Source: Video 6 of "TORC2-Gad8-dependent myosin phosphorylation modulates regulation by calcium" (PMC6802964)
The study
The authors work on Myo1, the only class one myosin of the fission yeast Schizosaccharomyces pombe, and on the calmodulin light chains that bind its neck region. They ask how phosphorylation of the neck and calcium bear on the myosin, on endocytosis and on polarised growth, in the vegetative cycle and in meiosis.

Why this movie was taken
It is one of a set of four matching movies (Myo1, Cam1, Cam2 and actin), each filming one tagged protein in vegetative and meiotic cells. Here the cells are living cam1.gfp cells, with GFP fused to Cam1, a calcium-binding calmodulin, at its own gene. The single grey channel is Cam1-GFP: brighter means more Cam1. Both cell types are in one field; the red arrow marks the meiotic cells, the others are vegetative (interphase). Each frame is a maximum projection of 13 widefield z-slices, 650 ms per frame. The file repeats frames (about 30 distinct of 89). No clock or scale bar is given.

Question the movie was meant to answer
How is Cam1 distributed, and how does its signal behave over time, in vegetative and in meiotic cells?

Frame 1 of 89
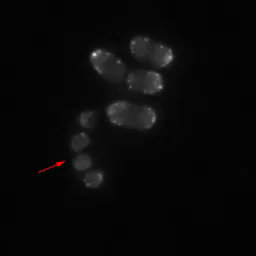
Cam1 is at work here in two life-cycle states: growing fission yeast rods, and a meiotic cell whose contents are packaged into four rounded compartments in a row, probably the developing spores of one ascus. Calmodulin is a small calcium sensor with many partners. One is Myo1, whose neck it binds as a light chain, supporting the myosin as it works with Arp2/3-nucleated actin at endocytic sites. In other fission yeast work, these patches assemble and disperse within tens of seconds and cluster where the cell grows, so the movie asks whether Cam1 turns over likewise, and whether meiosis changes that.

In the vegetative cells Cam1 is concentrated in cortical puncta at the cell ends, over a diffuse pool that is probably unbound or bound to other partners. The longest cell carries puncta at both ends, suggesting bipolar growth, whereas a neighbour loads one end heavily and leaves the other nearly bare, as expected before the second end starts growing. Such puncta are probably endocytic patches with Myo1, though Cam1 alone cannot prove it.

The meiotic compartments hold mainly diffuse, dimmer Cam1, with a few foci at the rims of some, so cortical recruitment is sparser but not absent. One frame cannot show lifetimes.

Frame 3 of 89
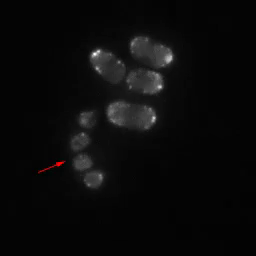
Cam1 stays at the same cortical sites over this interval, which is probably only one distinct time point (650 ms if that is the true spacing), while the amount at individual sites shifts. In the cell with one heavily loaded end, a second punctum strengthens beside the brightest one, and a faint streak along the side resolves into a distinct focus. A focus also stands out more at one tip of the longest cell, and the tip signal of the uppermost cell looks more concentrated. These sites are probably endocytic patches gaining Cam1, perhaps as Myo1's light chain, while others hold steady. All cells brighten by about a third, the meiotic compartments and the diffuse pool included, so that shared gain is imaging rather than recruitment.

The polarity of each vegetative cell is unchanged, as expected when patches turn over faster than the growth machinery relocates. In the meiotic compartments the few rim foci persist, clearest in the one at the end of the row below the arrow. No patch has yet been followed from appearance to loss, so lifetimes remain unknown.

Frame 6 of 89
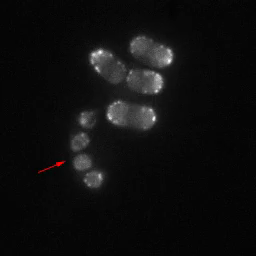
Cam1 is now leaving some cortical sites while staying or building at others, the first sign of turnover at individual sites. In the cell with one heavily loaded end, the focus on the flank toward the bare end fades almost into the cytoplasm even though the cell as a whole looks brighter, so general brightening cannot explain the loss. At the loaded tip, the outermost punctum weakens relative to its neighbour, while the focus on the opposite flank holds. Probably these endocytic patches are at different stages, with the fading one disassembling and releasing Cam1, perhaps along with Myo1.

The longest cell now shows a row of distinct puncta around the end that looked hazy, and its bright focus at the other tip persists, supporting bipolar recruitment. The uppermost cell's broad tip signal separates into several sites, though compression may have hidden these puncta earlier.

The meiotic compartments keep their sparse rim foci, with no clear turnover over an interval this short.

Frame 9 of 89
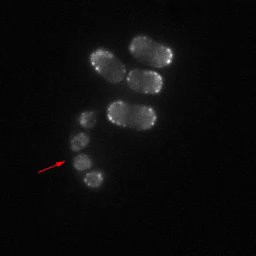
Cam1 is being exchanged between sites within the growing ends, while the ends themselves keep their polarity. In the cell with one heavily loaded end, the bright tip puncta collapse into a haze, but the focus on the flank holds and one between it and the tip strengthens. General dimming or bleaching could not produce both. At one tip of the longest cell the dominant focus weakens as another emerges beside it, while the main focus at the other end persists. These are probably endocytic patches out of phase, some shedding Cam1 as others load it; if Cam1 is bound to Myo1 here, the two may leave together. If only about 650 ms has passed, we are catching the tail of disassembly, not whole lifetimes.

The uppermost cell now gains a focus at its weaker end, as does the shorter cell below it, so these ends still recruit Cam1. In the meiotic row, the rim focus of the compartment second from the top fades toward the diffuse level while the lowest compartment keeps several, so Cam1 does leave meiotic sites, one at a time.

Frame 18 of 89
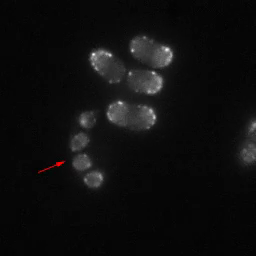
Cam1 has largely been redistributed among cortical sites within each growing end, while every vegetative cell keeps its polarity. In the uppermost cell, a tip focus that stays bright for most of the interval drops abruptly, and another brightens on the shoulder of the same end. In the longest cell, the foci low on one end fade as a single one rises on the opposite side, and the other end keeps several. Sites can gain or lose most of their Cam1 within about one time point, so neither step stands out as the faster. That fits endocytic patches assembling and disassembling; Cam1 leaving a surviving Myo1 patch (perhaps when calcium rises) would look the same without a Myo1 signal.

The cell with one loaded end now shows faint foci at its other end, so that end also recruits, only weakly.

The meiotic row is not idle: the compartment beside the arrow, diffuse until now, builds two small rim foci that persist, and the lowest keeps its broad rim focus and another on the opposite side. Exchange there looks slower. The newcomers at the edge of the field have drifted in.

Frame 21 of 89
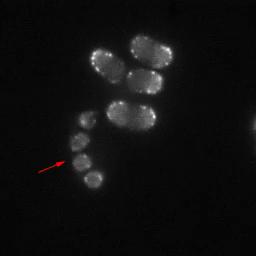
Cam1 has exchanged between sites in the growing ends again, leaving polarity intact. In the cell with one loaded end, foci along one flank strengthen as the extreme tip softens, and the faint foci at its far end nearly vanish, consistent with weak recruitment there. In the uppermost cell, a focus low on the brighter end rises, and at the weaker end one fades as a neighbour beside it appears. The longest cell gains one focus and brightens another at one end, as its lower foci dissolve. Opposite changes within single cells argue against bleaching and fit endocytic patches out of phase.

All this appears in one step, with gains as abrupt as losses. If an endocytic patch normally takes several seconds to build, that suggests more than 650 ms has passed.

The meiotic rim foci barely change across the same step, including the two new ones beside the arrow, supporting slower exchange there. The loose cells at the field's edge have mostly drifted out.

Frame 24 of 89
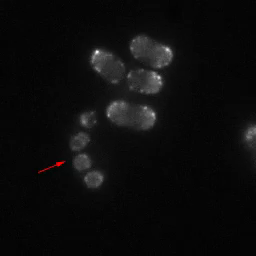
Cam1 has left several cortical sites while loading others. In the cell with one loaded end, the row of foci that had strengthened along the flanks fades, as one focus at the tip's shoulder brightens and Cam1 returns to the far end. The uppermost cell loses the low focus that had just risen. The shorter cell sheds a focus from its brighter end but gains one on the opposite shoulder and several small ones toward its weaker end. The longest cell's shoulder focus dims while one at the extreme tip sharpens.

The whole field dims by about a fifth, equally in vegetative cells and meiotic compartments, so that shared loss is imaging; relative to their own cytoplasm the cells are as punctate as before. Probably endocytic patches are disassembling while others load Cam1; a calcium-driven release from Myo1 across whole cells is not what this looks like.

In the meiotic row, the compartment beside the arrow loses one of its two rim foci, about three time points after it formed, and the uppermost slowly strengthens small ones, so exchange there is slow but not absent.

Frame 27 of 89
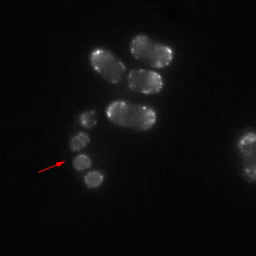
Cam1 is reloading some cortical sites while leaving others, so the growing ends keep recruiting it. In the longest cell, one end builds a strong focus and a second beside it, while at the opposite end one focus dissolves into haze and its neighbour holds. The shorter cell's brightest tip focus weakens as smaller ones line the same end and a patch along its side strengthens. In the cell with one loaded end, Cam1 rises on the flank and spreads across the tip; at the far end one focus fades and another appears nearby, so recruitment there is weak but recurrent.

Gain and loss within single cells fit endocytic patches cycling independently. A calcium rise releasing Cam1 throughout a cell would be expected to affect its sites together, so this pattern gives it no support, though local release remains possible.

The meiotic compartments stay mostly diffuse. In the uppermost, one focus on the side away from the vegetative cells sharpens slightly; Cam1 has been concentrated there for at least five time points, longer than any of the vegetative sites just described.

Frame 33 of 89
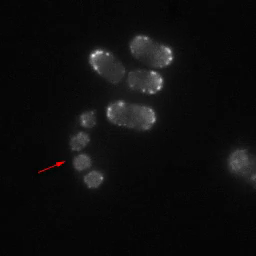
Cam1 is cycling on and off individual cortical sites within about two distinct time points. On the flank of the shorter cell, a diffuse patch sharpens into one bright focus and then dims as a neighbour nearer the tip rises and new foci load around that end. In the cell with one loaded end, Cam1 leaves the far end stepwise until it is almost bare, while the loaded tip and its shoulder resolve into a row of foci. The uppermost cell recruits two foci at its weaker end. The longest cell progressively loses a shoulder focus from one end while its other end consolidates one.

In wild-type fission yeast, Cam1 stays at an endocytic patch for about ten seconds [PMC9303947]. If these are such patches, replacement this rapid suggests that the distinct images are a few seconds apart rather than 650 ms, so absolute lifetimes cannot be read here.

In the meiotic row, the lowest compartment's rim focus, which had weakened without disappearing, rebuilds over two steps as a small focus fades in the uppermost. Cam1 can therefore still be recruited and released there, but at fewer sites.

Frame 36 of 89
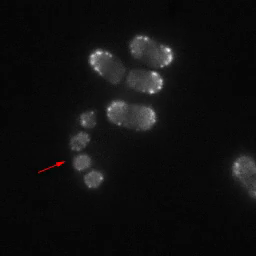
Cam1 keeps exchanging among cortical sites without shifting cell polarity. The shorter cell now recruits it more asymmetrically: small foci along its side and weaker end fade, while two strong foci persist on opposite shoulders of its brighter end. In the longest cell, a shoulder focus dissolves into haze as one of a faint pair low on the same half strengthens and the other goes, and the other end's strongest focus softens. The uppermost cell loads a focus at the lower edge of its brighter end, and the cell with one loaded end gains one farther along its flank while its far end stays bare. Such opposite changes again fit endocytic patches cycling independently, probably with Myo1.

In the meiotic row, the lowest compartment retains its rim focus and the uppermost sharpens one, while the compartment beside the arrow stays mostly diffuse. Some meiotic sites therefore hold Cam1 while vegetative sites turn over.

The loose cell shows end foci after drifting and refocusing, so these need not be new recruitment.

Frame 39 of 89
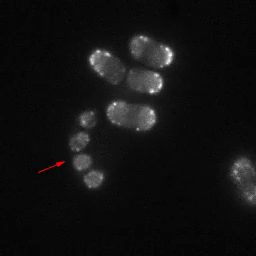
Cam1 loads a strong new site on the side of the longest cell while leaving another, so recruitment is not confined to the extreme tips. The low focus on one half of that cell dissolves as a sharp one appears on the same flank, across the cell's middle. The gap is about a third of the cell's length, so this is probably a separate endocytic patch rather than one that moved. Each end also strengthens a shoulder focus.

In the shorter cell, one of the two shoulder foci that had persisted now weakens, while its opposite partner holds and the tip rim between them fills in. Neighbouring sites thus release Cam1 independently, as expected if each patch disassembles on its own schedule. The cell with one loaded end shows faint foci again at its far end, supporting weak, recurrent recruitment there.

In the meiotic row, the rim foci of the uppermost and lowest compartments soften slightly, while the two between them each strengthen a small focus on the lower rim, so exchange remains sparse but reaches every compartment.

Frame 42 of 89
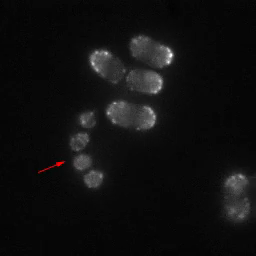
Cam1 has now largely left the side site in the longest cell that was sharp one interval ago, so that recruitment was brief. Only a faint trace remains, while foci around both of its ends persist, so the loss is local rather than a release throughout the cell. This fits a short-lived endocytic patch disassembling, probably with Myo1, although Cam1 leaving a surviving patch would look the same.

The cell with one loaded end loses the focus farthest along its flank yet gains small ones at its far end, one on the edge facing the shorter cell, again showing weak, recurrent recruitment there. The uppermost cell's weaker end dims as its brighter tip holds. In the shorter cell, the brighter end's shoulder foci soften and faint ones appear at its weaker end. Polarity is unchanged.

In the meiotic row, the lowest compartment's rim focus holds with little change, as does the uppermost's, while the small focus that had formed beside the arrow partly fades. The loose cell has drifted and turned, so its foci cannot be compared.

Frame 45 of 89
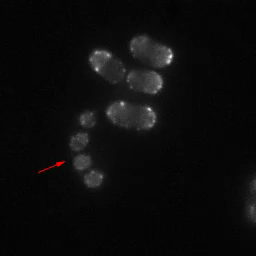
Cam1 is building at a few strong cortical sites as it leaves others. In the longest cell, a strong focus builds on the shoulder of one end and another brightens on the same flank at the other end. In the cell with one loaded end, most of the row along the tip and flank fades to haze, leaving one bright focus on each side where the loaded region meets the dimmer part of the cell. That paired arrangement is probably chance, since no band joins the two foci as a division ring would. The uppermost cell keeps two strong tip foci while its weaker end holds little, and the shorter cell sharpens small foci at its weaker end.

All cells dim together by about a sixth, meiotic compartments included, so that shared change is imaging and says nothing about release. Endocytic patches out of phase remain the likeliest cause of the local gains and losses.

In the meiotic row, the uppermost compartment's foci soften slightly while the lowest strengthens its rim foci, so exchange there stays sparse.

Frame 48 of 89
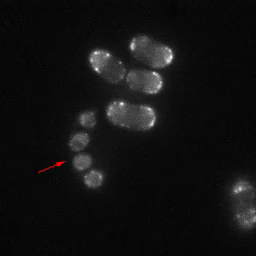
Cam1 is loading back onto the growing ends, including sites that had looked nearly spent. The uppermost cell builds a strong focus at its weaker end, so that end still recruits in bursts. The shorter cell fills a row of foci on the shoulder of its brighter end as those at its weaker end fade. In the cell with one loaded end, tip foci return between the two paired ones, which supports the pairing being chance, and a small focus appears on its far half. The longest cell keeps its shoulder focus and gains Cam1 along the lower rim of its other end. These are probably new endocytic patches, with Myo1.

All cells and meiotic compartments brighten together by about a third, which is imaging; only the changes at individual sites report Cam1.

In the meiotic row, the one-sided focus of the uppermost compartment, present for at least a dozen time points, weakens clearly, while the lowest keeps its rim foci. Meiotic sites thus do release Cam1, but after holding it far longer than the vegetative ones. The loose cell drifts back in, with Cam1 enriched at both ends.

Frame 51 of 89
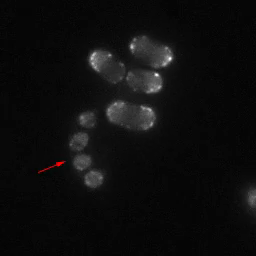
Cam1 is leaving several of its strongest cortical sites and gathering at others, so the burst of loading in the last interval is already being partly undone. In the longest cell, the shoulder focus that had persisted for two intervals dissolves, leaving smaller foci around that end, while the other end still holds several along its rim. The cell with one loaded end loses one of its paired flank foci to haze as its opposite partner remains, though weaker. This again argues that the two were separate sites, probably endocytic patches disassembling on their own schedules.

The shorter cell's row of foci gives way to one strong shoulder focus and a few lower on the same end. The uppermost cell keeps a sharp tip focus, and the focus at its weaker end strengthens further against its cytoplasm, so that burst is still building. The shared dimming of all cells is imaging.

In the meiotic row, the uppermost compartment loads a new focus close to the one it has just lost, on the same side, and the compartment below it gains a rim focus, while the lowest keeps its own.

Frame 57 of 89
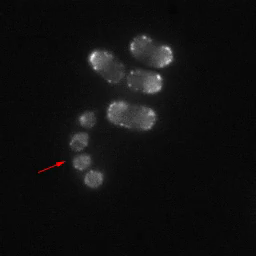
Cam1 is being recruited to the less active ends of several vegetative cells, while some sites at their heavily loaded ends release it. The shorter cell sharpens small foci at its weaker end as the lower foci of its brighter end dissolve into haze, though its shoulder focus holds. The uppermost cell builds a second focus at its weaker end while the earlier one there declines and its strongest focus at the other end fades. In the cell with one loaded end, a focus appears on one side of the far end as those facing the shorter cell fade. This is probably chance overlap of independent endocytic patches, since polarity is unchanged.

In the longest cell, one focus sharpens near a tip and is then almost lost within two distinct steps, while a new one loads on the flank near mid-cell. That again shows recruitment away from the tips.

In the meiotic row, the uppermost compartment keeps building the patch that replaced its long-held focus on the same side, while the lowest compartment's main rim focus fades. Both changes spread over more than one step, so exchange there looks slower than in the vegetative cells.

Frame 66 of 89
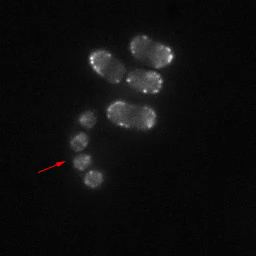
Cam1 is being recruited along the sides of the vegetative cells and at their weaker ends, as well as at the loaded tips. In the longest cell, the flank site near mid-cell grows within one distinct step into a row of foci, then narrows over the next two to one strong focus with a faint tail, so recruitment away from the tips can outlast a single brief event. This is probably several neighbouring endocytic patches firing close together. A shoulder focus on the same cell flares and dissolves meanwhile.

The shorter cell consolidates one strong focus at its weaker tip and another low on its side, as its main shoulder focus fades. In the cell with one loaded end, the tip row blurs and then re-forms as a string down one flank, while a far-end focus lasts two steps. The uppermost cell does the opposite, concentrating Cam1 at its brighter tip as the weaker end fades.

In the meiotic row, the uppermost compartment's patch weakens but stays. The compartment beside the arrow builds a broad focus on its upper rim that lasts through the interval, and the lowest gains one on its own rim. Cam1 is thus still recruited there, and it stays longer once it arrives.

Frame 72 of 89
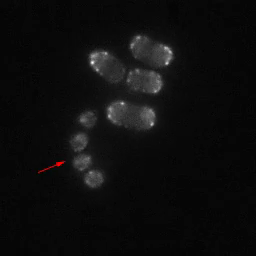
Cam1 has now nearly left the side of the longest cell: the remaining focus near mid-cell weakens into two faint ones, then almost disappears over two distinct steps. Meanwhile, a hazy arc on one shoulder gives way to a sharp focus that lasts through the second step, and a broad tip signal at the other end dims before a compact focus loads there. Side recruitment was therefore transient, probably a local cluster of endocytic patches finishing at slightly different times.

The shorter cell sheds Cam1 from its weaker tip and low side site, while a focus appears on the opposite side and lasts. The cell with one loaded end loses its far-end focus within one step. The uppermost cell's extreme tip fades only in the second step, as a site at its lower edge and others at its weaker end strengthen.

In the meiotic row nothing is lost over the same two steps: the uppermost compartment still holds its broad patch, and the compartment beside the arrow and the lowest keep their upper rim foci. The contrast with the vegetative flank, cleared in that time, again points to slower exchange.

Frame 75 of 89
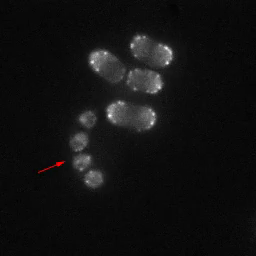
Cam1 is loading back onto the growing ends, with several vegetative cells recruiting it at once. In the longest cell, the tip focus intensifies as the sharp shoulder focus breaks into smaller, dimmer ones. At its opposite end a second focus joins the compact one that had just loaded, and the last trace of the side cluster near mid-cell is gone. The uppermost cell strengthens a focus at its weaker end and gains another low on its side, while its brighter rim holds. The shorter cell swaps sites, with the lasting side focus softening as one appears on the opposite flank and others load around its brighter end. These are probably new endocytic patches, with Myo1. The cell with one loaded end keeps its main foci and its nearly bare far end.

All cells and compartments brighten together by more than a quarter, which is imaging; the local gains and losses are not.

In the meiotic row, the lowest compartment sharpens one rim focus as another weakens, the compartment beside the arrow strengthens the foci it already had, and the uppermost keeps its broad patch. Sparse recruitment thus continues there.

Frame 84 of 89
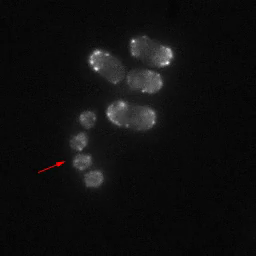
Cam1 has left nearly all the strong cortical sites in the shorter cell, while the other vegetative cells still load it. Its bright tip foci dissolve over three distinct steps into haze, leaving one clear focus low on its side. This is the nearest yet to a cell-wide release. Because the loss is stepwise and that site holds Cam1, it is probably a lull in which endocytic patches finish faster than new ones start; a calcium-driven loss from Myo1 cannot be excluded, since raised calcium does dissociate the two in other work [PMC9303947].

In the longest cell, one shoulder site loads Cam1 over two steps, then blurs into a broader patch within one, probably as it disassembles. Meanwhile the opposite end fades, and a low flank focus gives way to one nearer mid-cell. The uppermost cell's weaker end empties, then recruits a sharp focus. The cell with one loaded end rebuilds its flank foci and gains a small one at its far end.

In the meiotic row, the uppermost compartment's broad patch gives way to rim foci and the lowest becomes diffuse. The compartment between the uppermost and the arrow steadily builds a rim focus, and the one beside the arrow keeps its own throughout, so Cam1 exchange there is slow rather than absent.

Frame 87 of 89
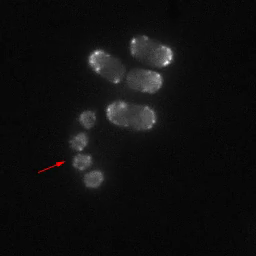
Cam1 is being loaded strongly at the far end of the cell with one loaded end, where the faint focus of the last interval becomes one of that cell's brighter sites in about one distinct step. Meanwhile the foci on its loaded flanks weaken and blur, and one at the tip holds. That far end therefore still recruits in bursts, probably through a single endocytic patch with Myo1, and nothing yet suggests that growth has switched ends.

The shorter cell loses its last strong focus, low on its side, but loads its brighter end's shoulder again. The lull there is thus beginning to lift locally, which fits patches cycling independently, though it does not exclude a brief calcium effect. In the longest cell, the flank focus near mid-cell nearly disappears and the shoulder patch spreads and dims, while the opposite end gains Cam1 along its lower rim. The uppermost cell mostly holds its sites.

In the meiotic row, the uppermost compartment's faint rim foci fade into diffuse signal and the others barely change, so exchange there stays sparse.

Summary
Cam1 exchanges between a diffuse pool and short-lived cortical sites, while each growing cell keeps its polarity. The film holds 30 distinct images. At 650 ms each they would span about 19 s, but the turnover points to a slower clock: vegetative foci seen more than once last about four images, and Cam1 stays at an endocytic patch for about 10 s in other work [PMC9303947]. The images are therefore probably 2 to 3 s apart, and the film lasts a minute or more.

In vegetative rods, Cam1 foci crowd the growing ends throughout. The longest cell loads both ends, while another loads mainly one. Within each end, sites gain and lose Cam1 out of phase from frame 6 onward, rising and falling about equally fast. A side focus is bright at frame 39 and mostly gone at 42, and a side cluster forms and clears between 57 and 75. Weaker ends recruit in bursts, as at 48 to 57 and 87. These sites are probably endocytic patches where Cam1 serves Myo1 as a light chain, though neither Myo1 nor actin is seen here. Whole-field brightening and dimming is shared by all cells, consistent with each image being scaled to its brightest point, so it is not biology.

In the meiotic row, Cam1 stays mostly diffuse, with fewer rim foci that hold it longer. One site in the lowest compartment carries a focus almost continuously from frame 1 to 54, and one beside the arrow from 60 to 87.

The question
The movie answers it largely. Distribution is clear: vegetative cells concentrate Cam1 in cortical foci at their ends (frames 1, 21, 39, 87), whereas the meiotic compartments, probably spores, hold more even signal, on average about a tenth dimmer, with few foci and no lasting growing end. Relative dynamics are clear too: the changing part of the focus pattern loses half its correlation after about one image in vegetative cells, but only after about three in each meiotic compartment, so meiotic exchange is roughly three times slower in the same images. Absolute lifetimes are not secure, because the interval is uncertain and projection merges sites, and one row of four compartments cannot represent all of meiosis.

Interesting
1. Meiotic foci turn over slowly. In the companion films, Myo1 and actin also exchange more slowly in meiotic cells than in vegetative ones, so probably the whole patch is slowed rather than Cam1 merely binding longer. Confidence is moderate. Filming Cam1 and Myo1 together in more asci would test it.

2. The weak end of the cell with one loaded end is almost bare at frame 33, but recruits faintly on and off (18, 24, 42, 63 to 66) and strongly at 87. An end not yet growing may already fire isolated endocytic patches. I am confident of the bursts, not their meaning; filming Cam1 with a growth marker through the switch to bipolar growth would test it.

3. One flank of the longest cell fires repeatedly (12, 30 to 36, 39, 57 to 72, 78, 84), and the site at 39 is used again at 78. Patches may favour marked spots there, or the cell may be starting to recruit toward mid-cell before division. Confidence is low; compare with simulated random firing, and film longer with a ring marker.

4. The shorter cell loses nearly all its strong foci by frame 84 and only partly reloads by 87. It could be a chance lull, which I favour, or calcium releasing Cam1 from Myo1, as happens in vitro. Confidence is low; image Myo1, Cam1 and a calcium reporter together. Myo1 remaining as Cam1 leaves during a calcium rise would support release.

